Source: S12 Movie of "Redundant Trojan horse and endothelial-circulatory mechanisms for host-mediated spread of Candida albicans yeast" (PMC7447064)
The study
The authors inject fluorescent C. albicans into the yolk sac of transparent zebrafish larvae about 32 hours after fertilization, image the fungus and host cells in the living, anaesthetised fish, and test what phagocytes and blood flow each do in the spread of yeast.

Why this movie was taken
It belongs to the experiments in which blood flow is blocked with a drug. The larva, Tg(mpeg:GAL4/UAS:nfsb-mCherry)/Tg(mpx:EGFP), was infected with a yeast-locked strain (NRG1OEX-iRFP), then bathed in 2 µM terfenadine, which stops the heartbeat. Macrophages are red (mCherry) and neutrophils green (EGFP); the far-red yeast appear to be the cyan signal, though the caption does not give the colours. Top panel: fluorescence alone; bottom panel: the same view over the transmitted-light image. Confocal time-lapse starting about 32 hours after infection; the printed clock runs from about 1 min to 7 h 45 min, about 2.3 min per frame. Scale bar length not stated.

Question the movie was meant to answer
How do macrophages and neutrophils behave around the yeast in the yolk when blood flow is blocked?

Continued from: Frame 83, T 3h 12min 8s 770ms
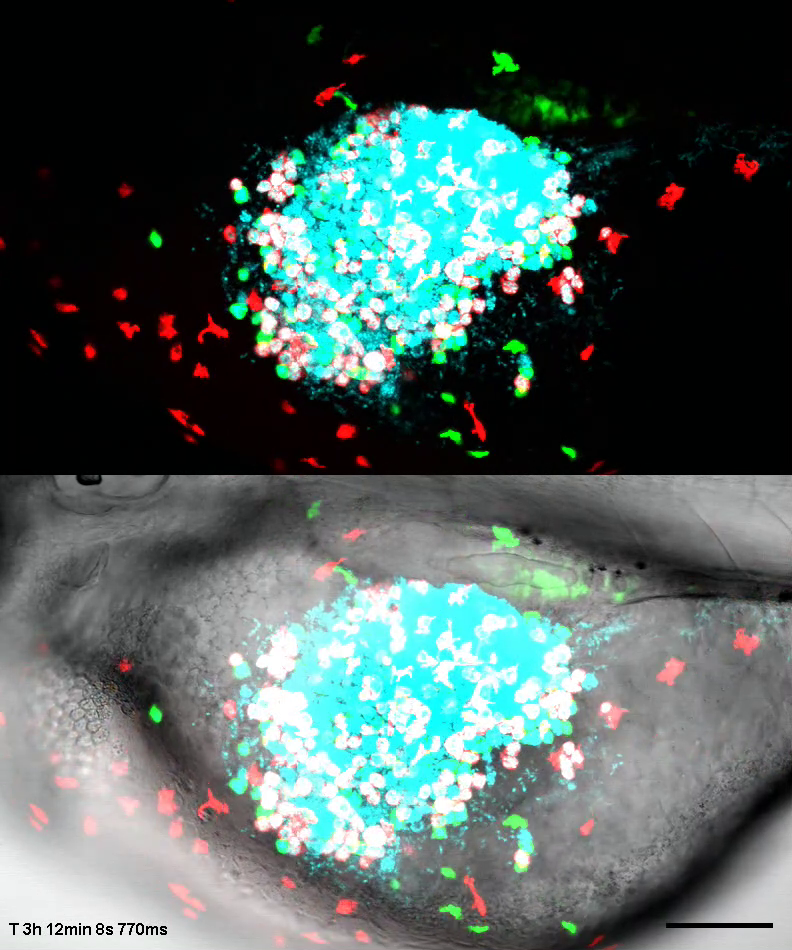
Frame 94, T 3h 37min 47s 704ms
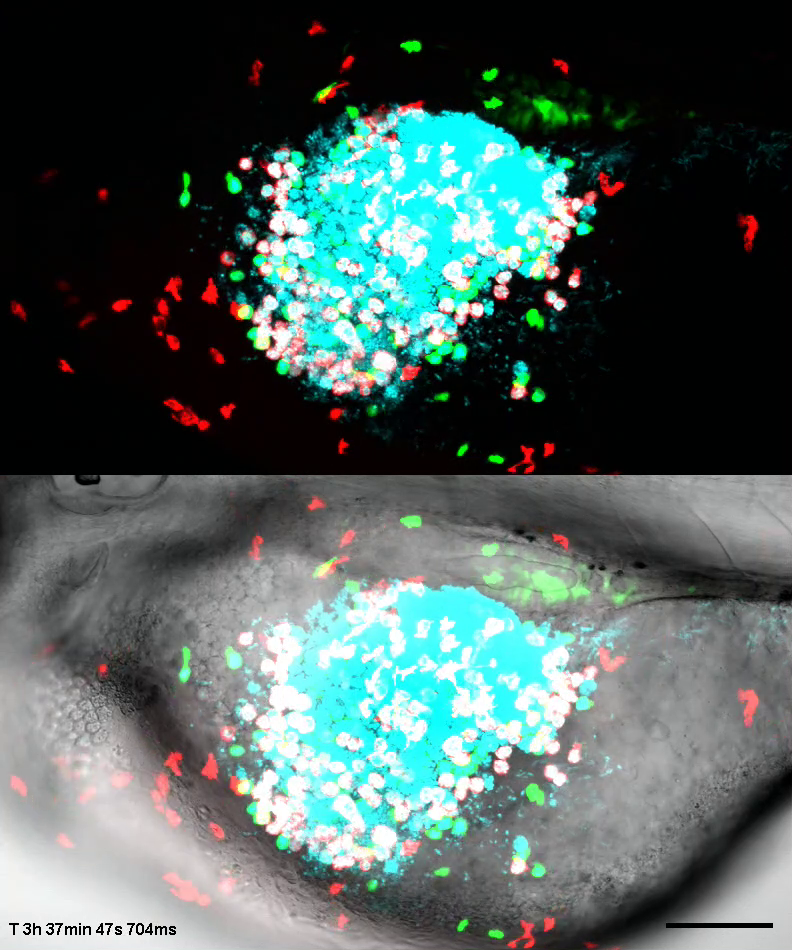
The tail-side macrophages now complete their trip, which strengthens the case for crawling resupply with circulation blocked. The nearer one reaches the margin within about 10 minutes. The farther one crawls along the dorsal yeast trail, turns ventrally and ends elongated at the mass's edge, still without obvious yeast. Another enters from farther tailward behind them. These successive headward paths fit a sustained attractant gradient, though the cue is not visible.

Adhesion in the tail-side rosette was weaker or briefer than I suggested: it separates into individual yeast-bearing cells that stay close by. The ventral macrophage that had elongated toward the mass instead withdraws.

Neutrophils keep exchanging places. One leaves the ventral yeast bodies and lingers between them and the margin, while another ends beside the bodies, which persist. On the head side, the neutrophil that left the mass in the first hour, now only faintly yeast-marked, crawls dorsally and ends stretched near yeast-marked ones at the border, which have barely moved.

The core persists, but yeast-bearing cells on its head-side flank begin to stand apart from one another, and its ventral edge lies about three cell widths beyond where it started. This is local spreading, with no visible long-range export.

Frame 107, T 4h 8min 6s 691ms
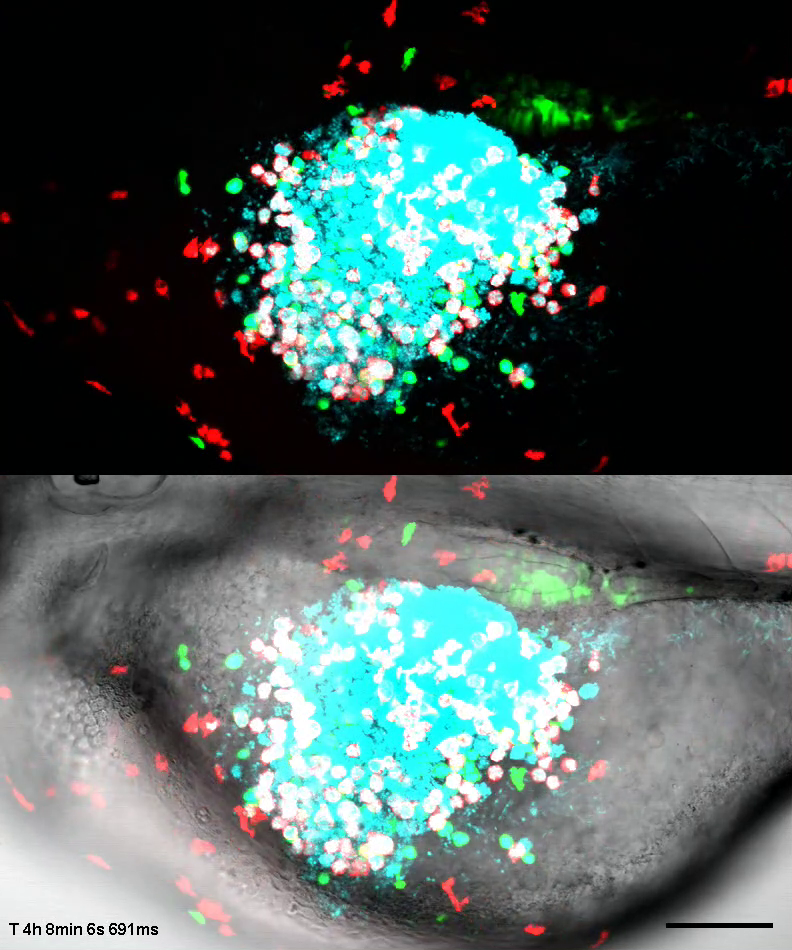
Macrophage resupply continues, but arriving cells stop at the border, which suggests that the final approach is controlled differently from the journey. The macrophage following from farther tailward crawls headward for about 20 minutes, then pauses just outside the tail-side margin. Crowding by yeast-bearing cells or a flattened attractant gradient could explain the stop. A ventral macrophage, probably the one that withdrew earlier, turns back and lengthens toward the mass, so retreat need not be permanent.

On the head side, a yeast-bearing macrophage shifts outward by about one cell width, while one without obvious yeast stretches toward it and ends beside it. Contact is clear, but yeast transfer is not. Another macrophage spreads against the ventral corner.

Two neutrophils now tightly flank the yeast-bearing macrophage at the tail-side ventral site. One overlaps yeast signal, so some of this yeast may be inside neutrophils. Dorsally, a neutrophil touches the border and retreats, while macrophages gather along the trunk side. The core and head-side yeast-marked neutrophils barely move, with no visible long-range export.

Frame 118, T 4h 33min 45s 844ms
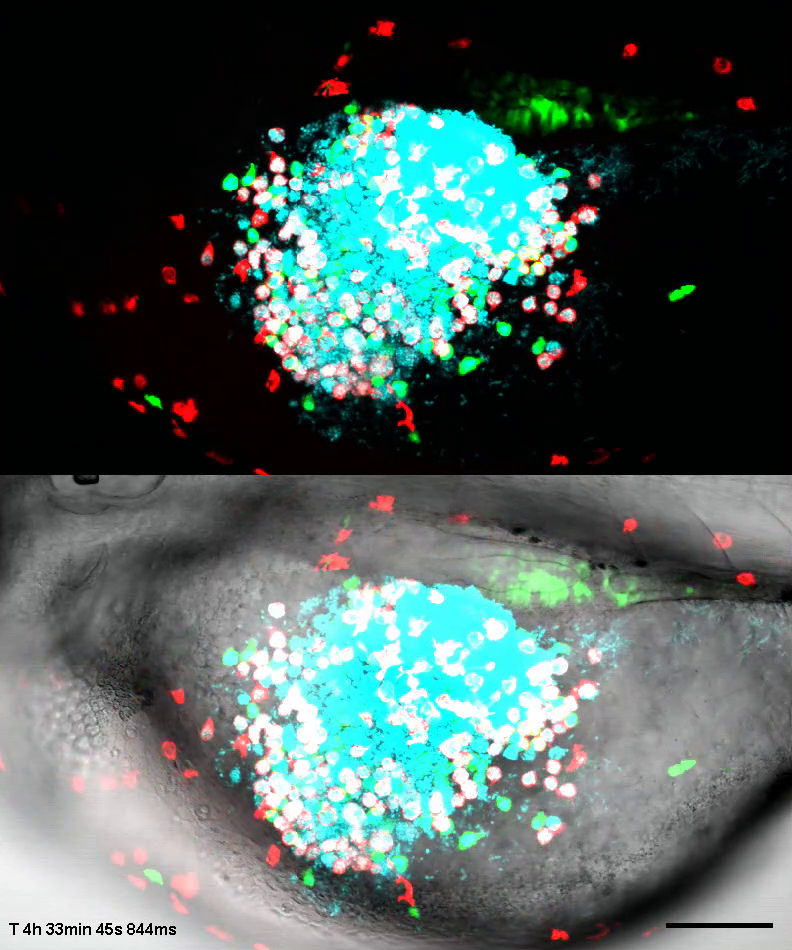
Phagocytes are covering the last gap to the yeast, though contact is often brief. The tail-side macrophage that had stopped short now stretches against yeast-bearing cells, so the border slows entry rather than barring it. The ventral macrophage reaches the mass within about 15 minutes, overlaps a neutrophil, then extends ventrally again without obvious yeast, as if probing and disengaging.

A neutrophil enters from the tail side and crawls rapidly headward across open yolk, further evidence of resupply without circulation. On the head side, the neutrophil that left with yeast in the first hour crawls back and joins a yeast-marked neutrophil at the margin, so its excursion of about three hours ends in return. In the head-side ventral yolk, a neutrophil overlaps a macrophage for minutes and separates, suggesting that some earlier overlaps were crossings or contacts rather than uptake.

Yeast-bearing cells are loosening from the core. Those standing clear of it become more numerous, mostly macrophages; a loaded macrophage edges off the dorsal, head-side border, and the tail-side ventral cluster shifts tailward by roughly a cell width or two. All fit short-range movement within the infected yolk rather than export.

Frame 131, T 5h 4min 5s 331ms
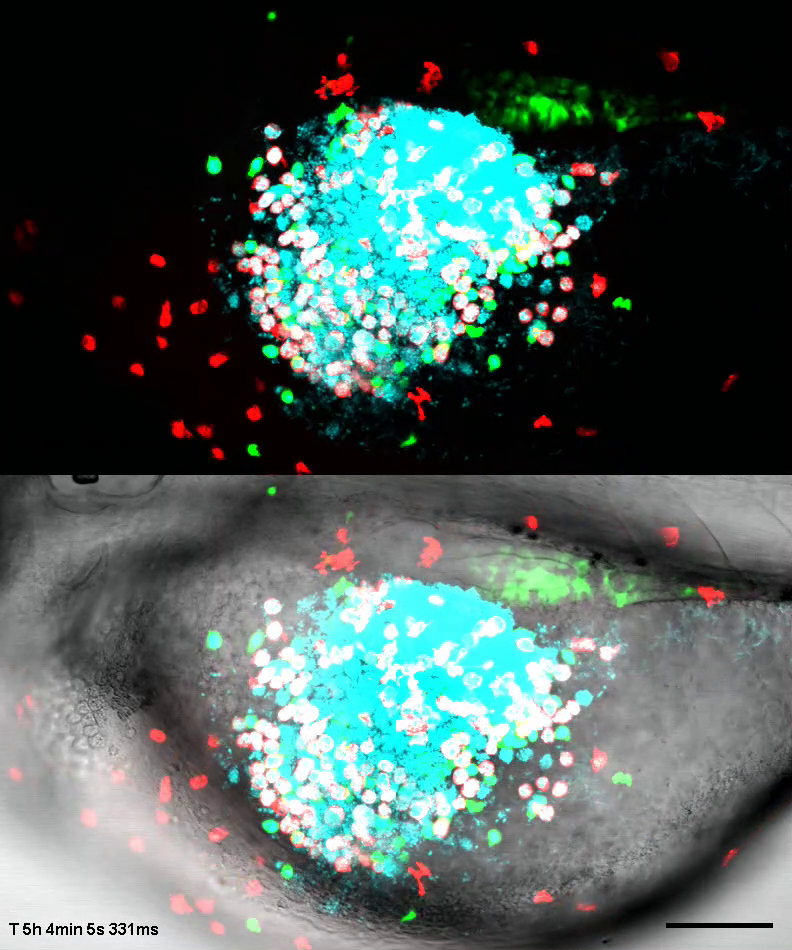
Neutrophils keep crossing the tail-side yolk toward the infection one after another, so crawling supply continues. The one already crossing reaches the margin within about 5 minutes and overlaps a macrophage there. A second then enters from farther tailward while the first is still at the border; it advances, wanders ventrally and ends just outside the border. Such wandering close to the target fits a shallow or changing attractant field there.

Macrophages change more slowly. The ventral one keeps a thin process on the mass while its body shifts away, then shortens and branches nearby, which suggests adhesion and intermittent probing. The tail-side arrival backs off slightly. Dorsally, at least two trunk macrophages crawl toward the border, and others spread through the head-side ventral yolk without obvious yeast.

A yeast-marked neutrophil on the head side moves outward one to two cell widths. At the tail-side ventral site, yeast-bearing cells draw together and neutrophil signal overlaps the unlabelled yeast clump, so the earlier tailward shift has not become export. The core persists.

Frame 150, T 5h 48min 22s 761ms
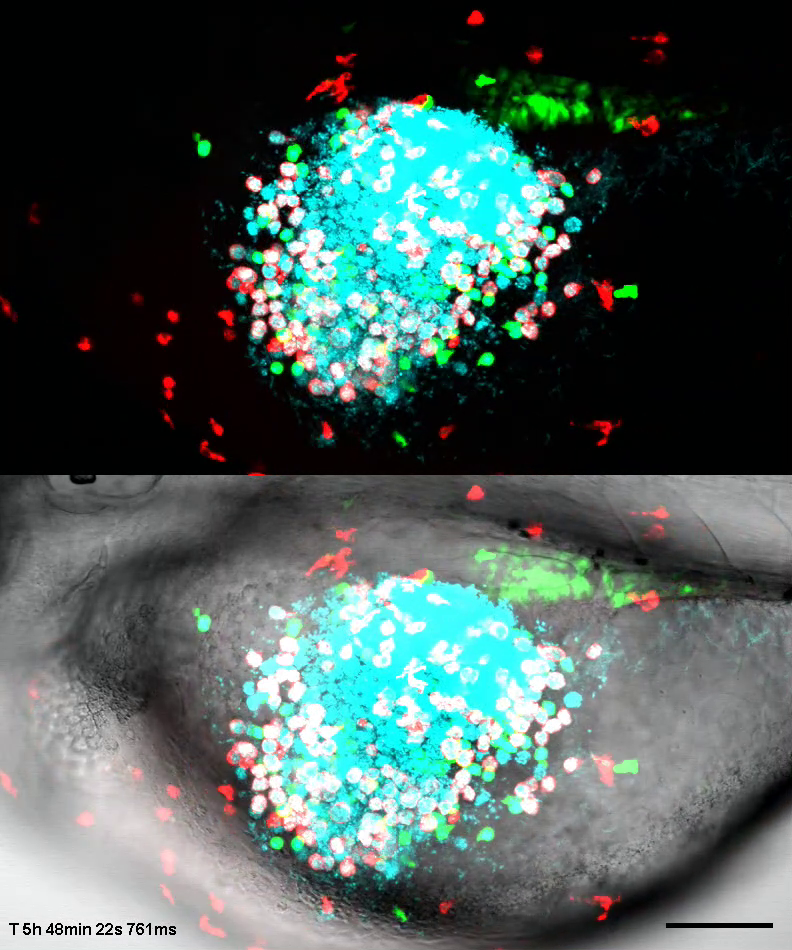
Macrophage supply now pays off at the head-side border: several crawl from the head-side ventral yolk to the margin within about 30 minutes, and the pool they left looks sparser. One mCherry-rimmed group there ends overlapping yeast signal, which could be fresh uptake or newcomers stacked on loaded cells. Dorsally, a trunk macrophage also closes the gap and ends at the border with a neutrophil.

Neutrophils keep their faster rhythm. The one waiting outside the tail-side border reaches the ventral yeast-bearing cells within about 10 minutes. Another enters from far tailward, crosses to the infection in about 12 minutes, overlaps the waiting macrophage for several minutes, then sits beside it, again favouring contact over uptake. Others gather at the head-side ventral margin.

The tail-side ventral yeast cluster shifts toward the mass and nearly rejoins it, so yeast-bearing cells can move inward as well as outward. The outlying head-side neutrophil drifts only about a cell width farther, and its yeast signal falls by about a third while its EGFP stays bright, as the earlier carrier's did. The core persists, and long-range export remains unseen.

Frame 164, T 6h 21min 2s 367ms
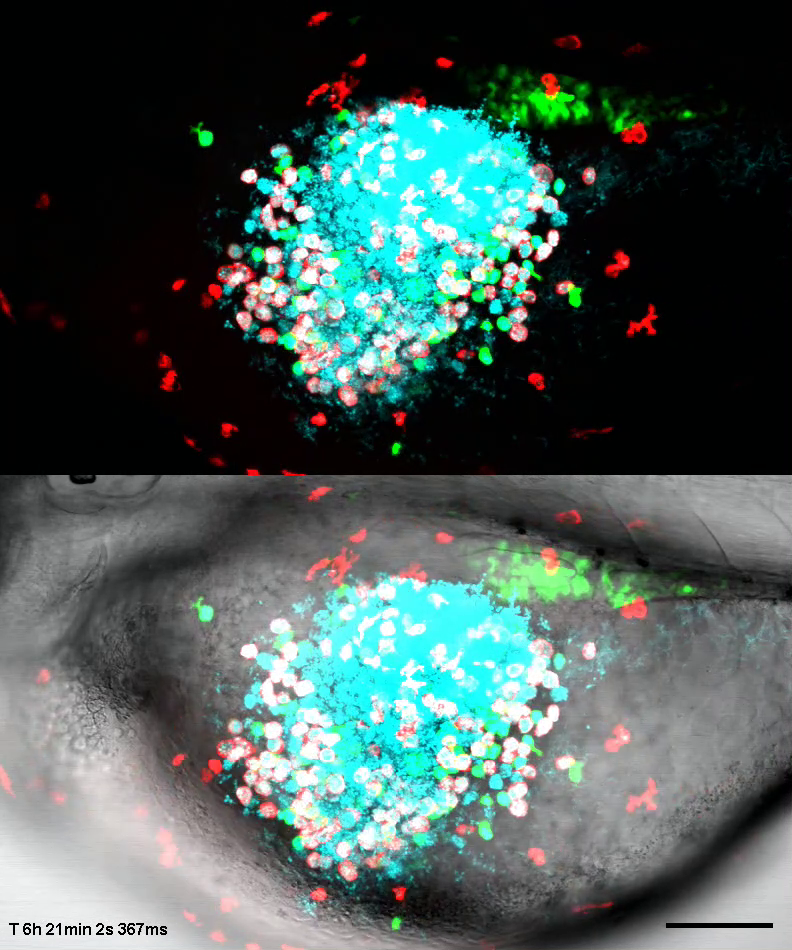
Neutrophil and macrophage traffic at the tail side now separates by speed and by how each cell finishes. The neutrophil beside the waiting macrophage first moves away, returns to touch it, then crosses to the mass within about 10 minutes and ends against an outlying yeast-bearing macrophage. The waiting macrophage, by contrast, withdraws slightly without obvious yeast, so it does not advance at once on a nearby target and may be pausing.

Supply still reaches in by crawling: another macrophage enters from farther tailward and advances headward, but has not yet reached the mass. In the ventral yolk, a compact macrophage leaves a thin mCherry strand behind and moves dorsally before stalling; the strand could be a second stretched cell or a shed process. A second ventral macrophage moves headward beneath the mass. At the ventral margin, a neutrophil and a macrophage overlap briefly, then separate, again favouring contact over uptake.

At the dorsal, tail-side corner, yeast without phagocyte label fray outward from the core toward the gut, which suggests loose yeast are spreading locally. The outlying head-side yeast-marked neutrophil barely shifts, its yeast signal still fading. There is no visible export.

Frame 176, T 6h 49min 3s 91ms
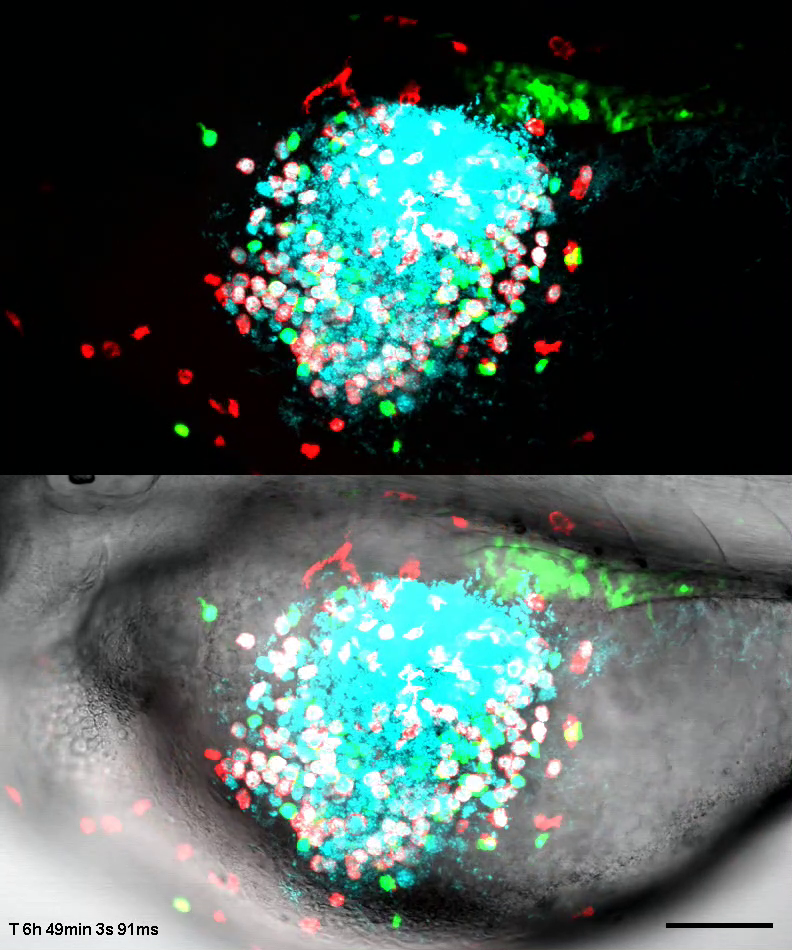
Macrophages that had paused now resume crawling, joined by others already on the way. The waiting tail-side macrophage stretches and moves closer to the mass, while the one behind it crawls headward and ventrally to the ventral tail-side yolk. The stalled ventral macrophage reaches the mass. Dorsally, one macrophage descends across the gut and arrives among the loose yeast at the upper tail-side corner, overlapping only a small part of them; another reaches an outlying yeast-bearing cell and ends overlapped with it, so uptake or transfer is not resolved. These near-simultaneous advances suggest a renewed local cue, though chance is possible.

A neutrophil leaves its yeast-bearing contact within about 5 minutes, meets one macrophage, passes to the waiting one, separates slightly, then overlaps it again. Such repeated meetings favour contact over engulfment. Another neutrophil loops out from the ventral margin and ends beside a macrophage.

The outlying head-side yeast-marked neutrophil barely shifts. The core persists without visible long-range export.

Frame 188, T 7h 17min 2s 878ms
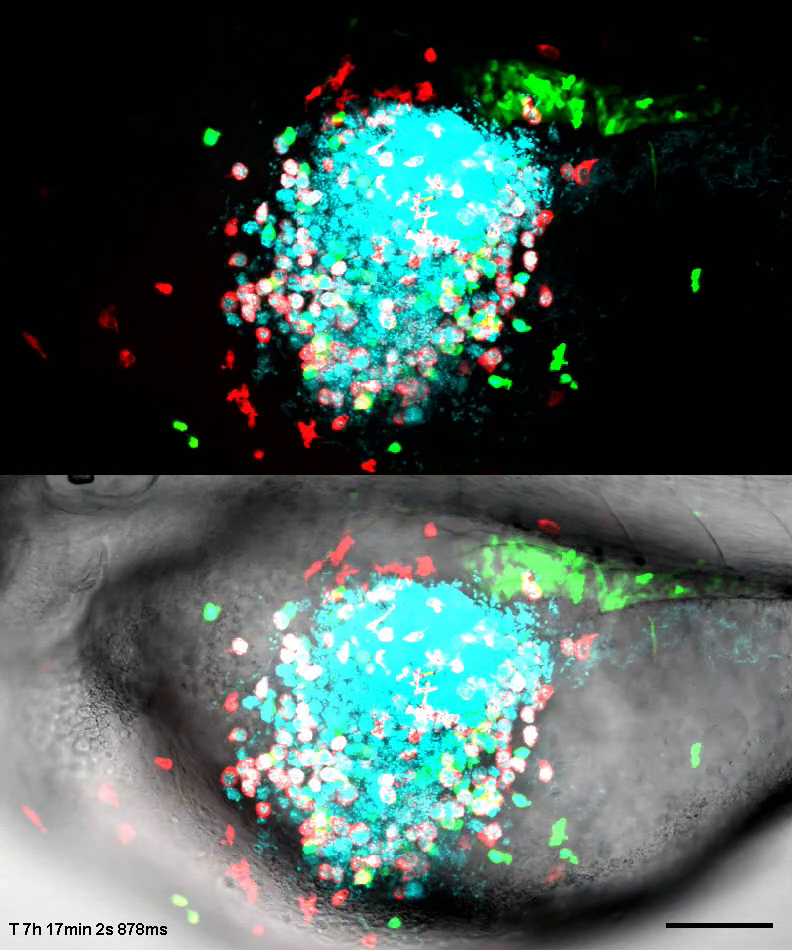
The macrophage advance now reaches its target, which supports reading the earlier stops as pauses. At the upper tail-side corner one macrophage gathers up loose yeast: its mCherry covers about a fifth of the yeast there at first and about four fifths some 28 minutes later, as the strands draw in toward its body. Progressive collection of this kind is much better evidence for uptake than a chance overlap. The waiting tail-side macrophage parts from its neutrophil and reaches yeast-bearing cells at the margin within about 15 minutes; a second, farther ventral, closes its gap as quickly and ends packed among loaded cells and neutrophils.

Neutrophils instead spread out. The one freed from the macrophage crawls ventrally and lingers with others just outside the mass, without obvious yeast, so brief contact leaves it intact and motile. New neutrophils enter from tailward, along the trunk and across the yolk, so crawling supply continues. On the dorsal border, macrophages gather further.

The outlying head-side yeast-marked neutrophil stays put, and the core persists without visible long-range export.

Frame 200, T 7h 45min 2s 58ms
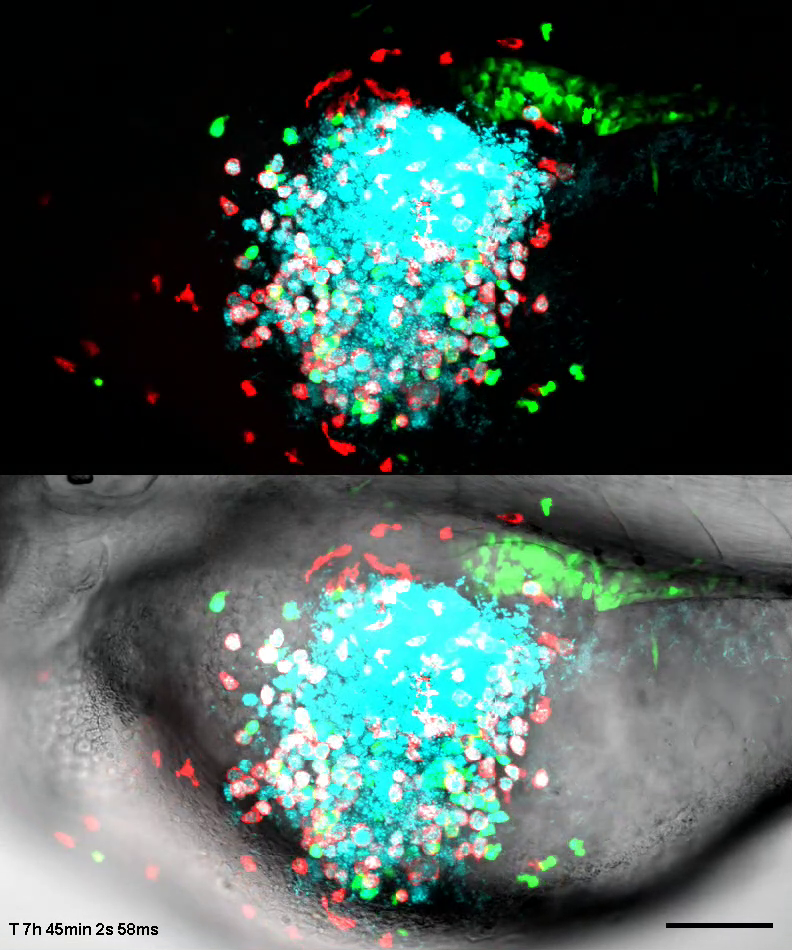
Neutrophil recruitment picks up in the last half hour, so the spreading out in the previous note was temporary. The far tailward neutrophil crawls headward and ventrally across open yolk within about 20 minutes to join those outside the mass, while several others line its tail-side ventral margin in a loose chain, consistent with a persistent local attractant. Traffic still runs both ways: one neutrophil without obvious yeast crawls headward away from the infection, and another appears along the trunk.

At the upper tail-side corner, the macrophage that was gathering loose yeast now holds them as one compact, rounded body, a little dorsal of the mass, which completes a convincing engulfment. Other macrophages keep alternating between stretched and compact forms along the dorsal border and beneath the mass; one without obvious yeast stretches against a yeast-bearing macrophage, showing contact but not transfer.

The outlying yeast-marked neutrophil shifts slightly dorsally. The core persists but extends farther ventrally. Over nearly eight hours, phagocytes remain motile and keep reaching the yeast, with only short-range carriage seen. That fits distant spread needing blood flow, but without a flowing larva in the same view this movie cannot prove it.

